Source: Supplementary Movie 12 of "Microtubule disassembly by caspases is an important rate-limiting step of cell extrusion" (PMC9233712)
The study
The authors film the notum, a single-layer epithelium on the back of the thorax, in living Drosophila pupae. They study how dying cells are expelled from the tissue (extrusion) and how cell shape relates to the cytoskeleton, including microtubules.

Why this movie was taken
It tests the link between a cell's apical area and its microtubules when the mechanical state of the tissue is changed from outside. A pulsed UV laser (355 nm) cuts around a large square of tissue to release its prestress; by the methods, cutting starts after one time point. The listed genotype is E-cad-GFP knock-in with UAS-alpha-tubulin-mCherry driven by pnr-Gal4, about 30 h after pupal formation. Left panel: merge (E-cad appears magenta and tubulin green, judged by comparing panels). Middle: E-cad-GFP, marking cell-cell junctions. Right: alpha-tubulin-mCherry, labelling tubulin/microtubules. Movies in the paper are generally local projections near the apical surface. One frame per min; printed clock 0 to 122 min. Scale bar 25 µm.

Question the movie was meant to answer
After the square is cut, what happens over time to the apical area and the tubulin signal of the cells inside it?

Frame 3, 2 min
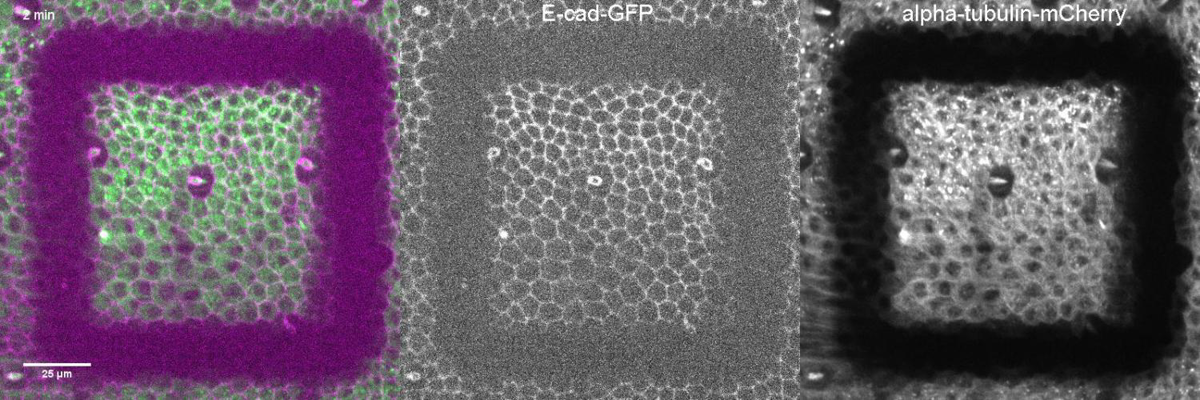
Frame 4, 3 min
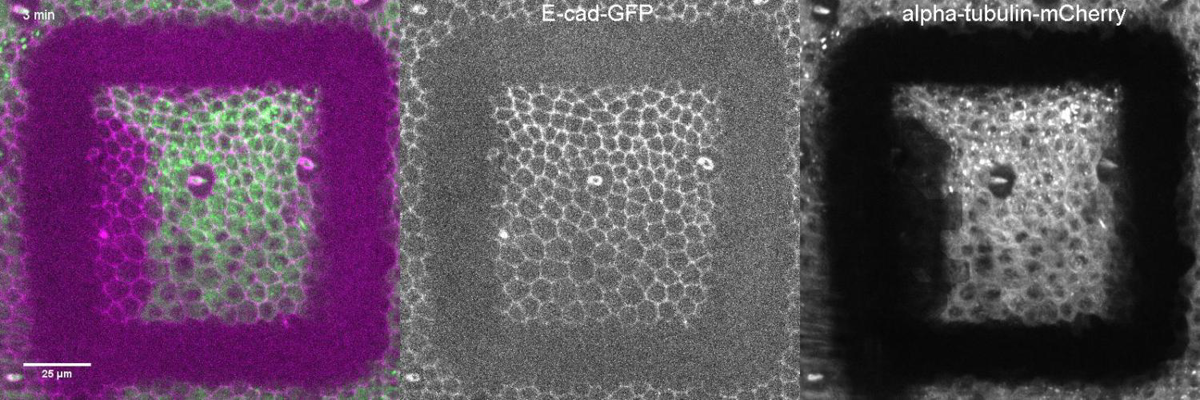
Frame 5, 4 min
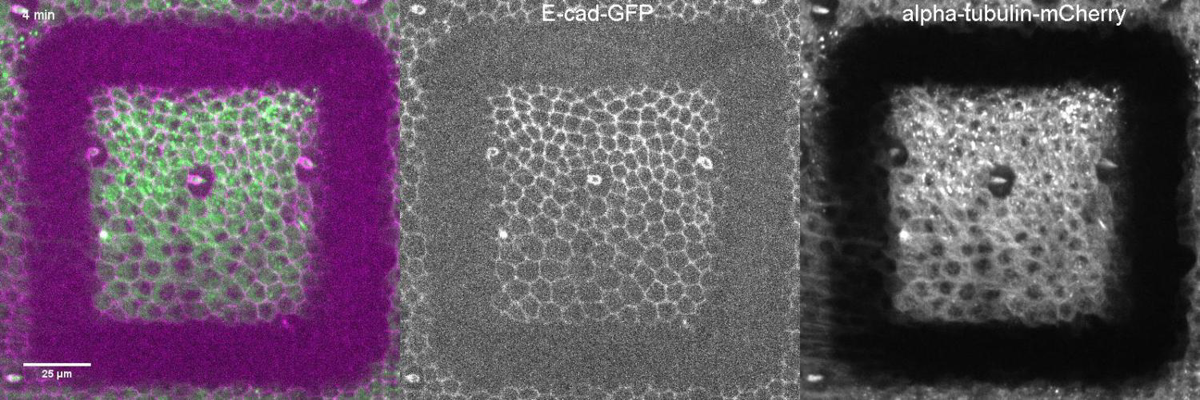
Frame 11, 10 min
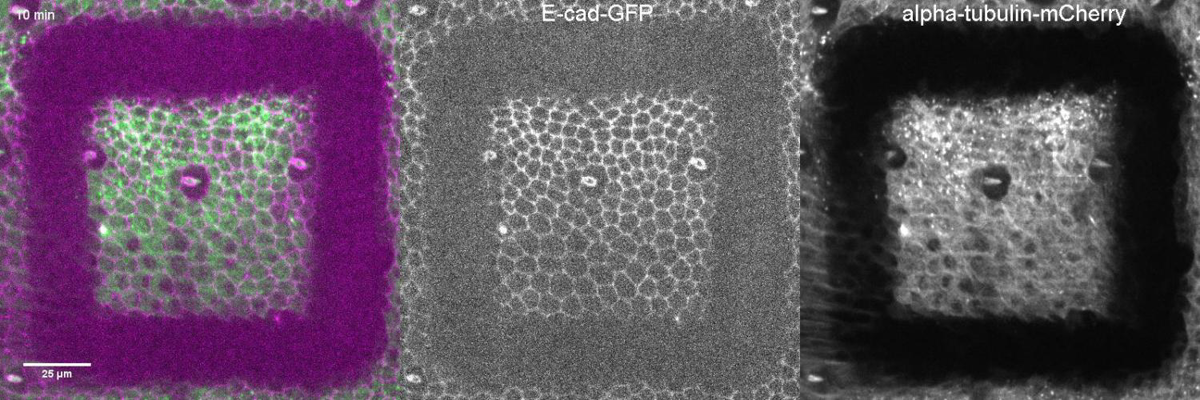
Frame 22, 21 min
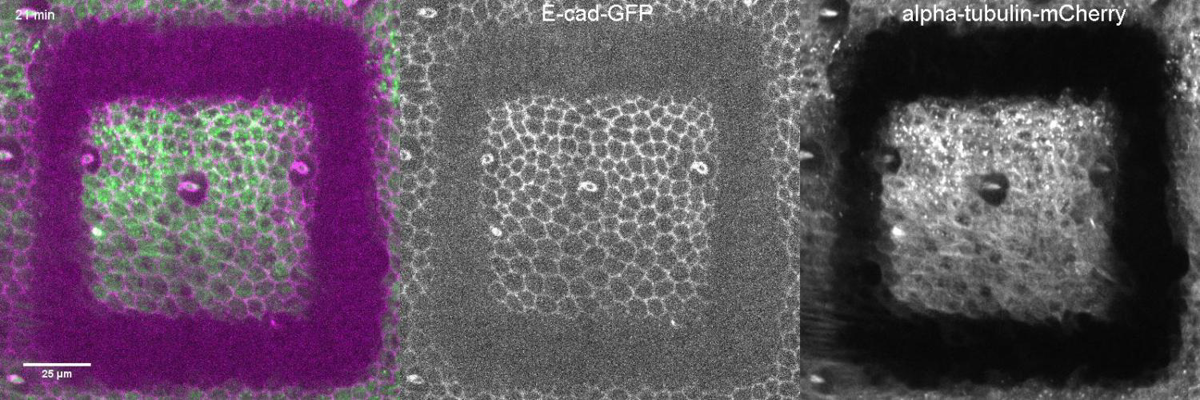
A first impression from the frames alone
Delayed, near-synchronous and fully reversible contraction of the island after the outer tissue has already recoiled. Seen (frames plus the measurements in my notes): outer tissue moves outward within 1-4 min while island area holds to within about 1-2%. Nearly all island cells then shrink together from about 5-8 min, reach about -12% at 12-14 min, and are back at starting area by 30-37 min. Released elastic prestress should shrink an island at once and leave it small, so a lag, a pulse and a full reversal look more like a triggered contractile response. Established: epithelial wounds set off calcium signals that spread through intact cells within minutes and can activate actomyosin. Inference: a wound-triggered contractile pulse in cells that were not cut, although late release of a restraint followed by pull from spreading border cells also fits.

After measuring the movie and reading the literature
Cut-out tissue shrinks late, then re-expands
In one fly pupa, a patch of skin with a laser cut around it kept its size for about five minutes, shrank by about an eighth and was back at its starting average area by about 35 minutes; the authors already plot a shrink followed by partial return, and the movie cannot tell what drives it.

The contraction claim needs a myosin or calcium signal, replicate squares and full z-stacks. None is available, so the cause is untested. What follows concerns one island in one pupa.

Cutting a square in the fly notum should free the cells inside to shrink at once. Here they did not. Tracked E-cadherin patches keep 98-99% of starting area to 5 min, fall to 87% at 13-14 min and return to 99% at 36-38 min. Cell segmentation and two bristle distances agree. About 58 of 71 cells were more than 5% smaller at 13 min. The pulse and lag are therefore real in this movie.

Three corrections narrow the claim. Onset is close to common, with half-times of 7-10 min, but the edge starts slightly earlier and shrinks more than twice as deeply as the core. Recovery is complete only on average: 45% of points are back within 5%, with the edge 6% small and the core 8% large; a slow second shrinkage follows, to 79% at 120 min. And the lag is shorter than it looks: faint cell outlines remain in most of the band at 1 min, fresh streaks appear on the right at 1 min and on the left at 3 min, and dim cells persist at lower left. Staged or incomplete severing could delay release.

A wound-triggered contraction remains possible. Small cuts in pupal wing recoil within about 20 s and notum wounds raise calcium. One indirect test was possible: uncut cells outside should shrink too. It was inconclusive (28 cells, p=0.31). The return may be partly a mechanical pull, since it is stronger along x while the left and right gaps narrow. Against this, the edge stays small, and the right side was already moving in during shrinkage. A change of projected plane is not excluded, as focus was not measured.

The authors already state and plot a transient constriction with re-expansion, from three pupae. Their mean perimeter falls at once and recovers only to about 0.925. This movie's lag and full mean recovery are thus not typical of their average, either because the other pupae differ or because the measurement does. Antunes et al. 2013, known here only by title, may already cover wound-triggered constriction.

Verdict: the pulse is real and in the source paper; the lag is specific to this movie and confounded by staged cutting; the contractile cause is open.

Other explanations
1. Late or stepwise release of prestress, about 45%. For: staged cuts, dim cells left in the band, top edge shrinking first, depth greatest at the edge, no lag in the 3-pupa mean. Against: core half-time no later than edge; several minutes of shrinkage, whereas small cuts in pupal wing recoil with a slow timescale of about 20 s (other tissue and much smaller cut). 
2. Wound-triggered contraction, about 40%. For: near-common onset, return, and calcium rises after notum wounds. Against or missing: no reporter; outside uncut cells gave median 0.947, mean 0.976 +/- 0.042, 28 of 42 cells paired, p=0.31, although their median series dipped to 0.872 at 12 min; a looser version gave about -8 to -12%. A signal entering from the wound also fits the edge-deep pattern, so that pattern does not separate 1 from 2. 
3. Doming, tilt or change of projected plane, about 10%. For: nuclear shadows fade in the tubulin panel during the dip; local projection, no side view. Against: outlines remain trackable (mean frame-to-frame match about 0.9). Focus was not measured, so not excluded. 
4. Drift or tracking error, under 3%: patches, segmentation and bristles agree.

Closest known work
Nearest opened: PMC9233712 (the source): same cut, same dip and return, plotted. Left over: a lag in this one pupa, absent from the published mean, and uneven recovery. 
PMC10843330 (opened): pupal wing; linear cuts with slow recoil of about 20 s, circular cuts for stress; differs in tissue and size. 
PMC9117934 (passages read): calcium rise after laser wounds in pupal notum; no cell-area measurement in the passages read. 
PMC3629559 (abstract only): calcium flash after wounding in fly embryo. 
Antunes et al. 2013 J Cell Biol, 'Coordinated waves of actomyosin flow and apical cell constriction immediately after wounding': title seen in a reference list; searches did not return it and the id I guessed was not in the collection. Not read. By title it is a wound-triggered constriction, so it may already cover the contraction reading.

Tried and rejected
Local strain in outer strips: three of five strips collapse to 0.4-0.7, a border-tracking failure; this also lowers trust in the outer displacements of a check. First outer-cell segmentation suggested an 8-12% dip; the stricter paired version was not significant, so no claim is made. Bristle triangle area and one distance failed (NaN). Raw tubulin brightness was not used: it falls over time, unlike the paper's normalised curve. Movie 21 rejected as a control.

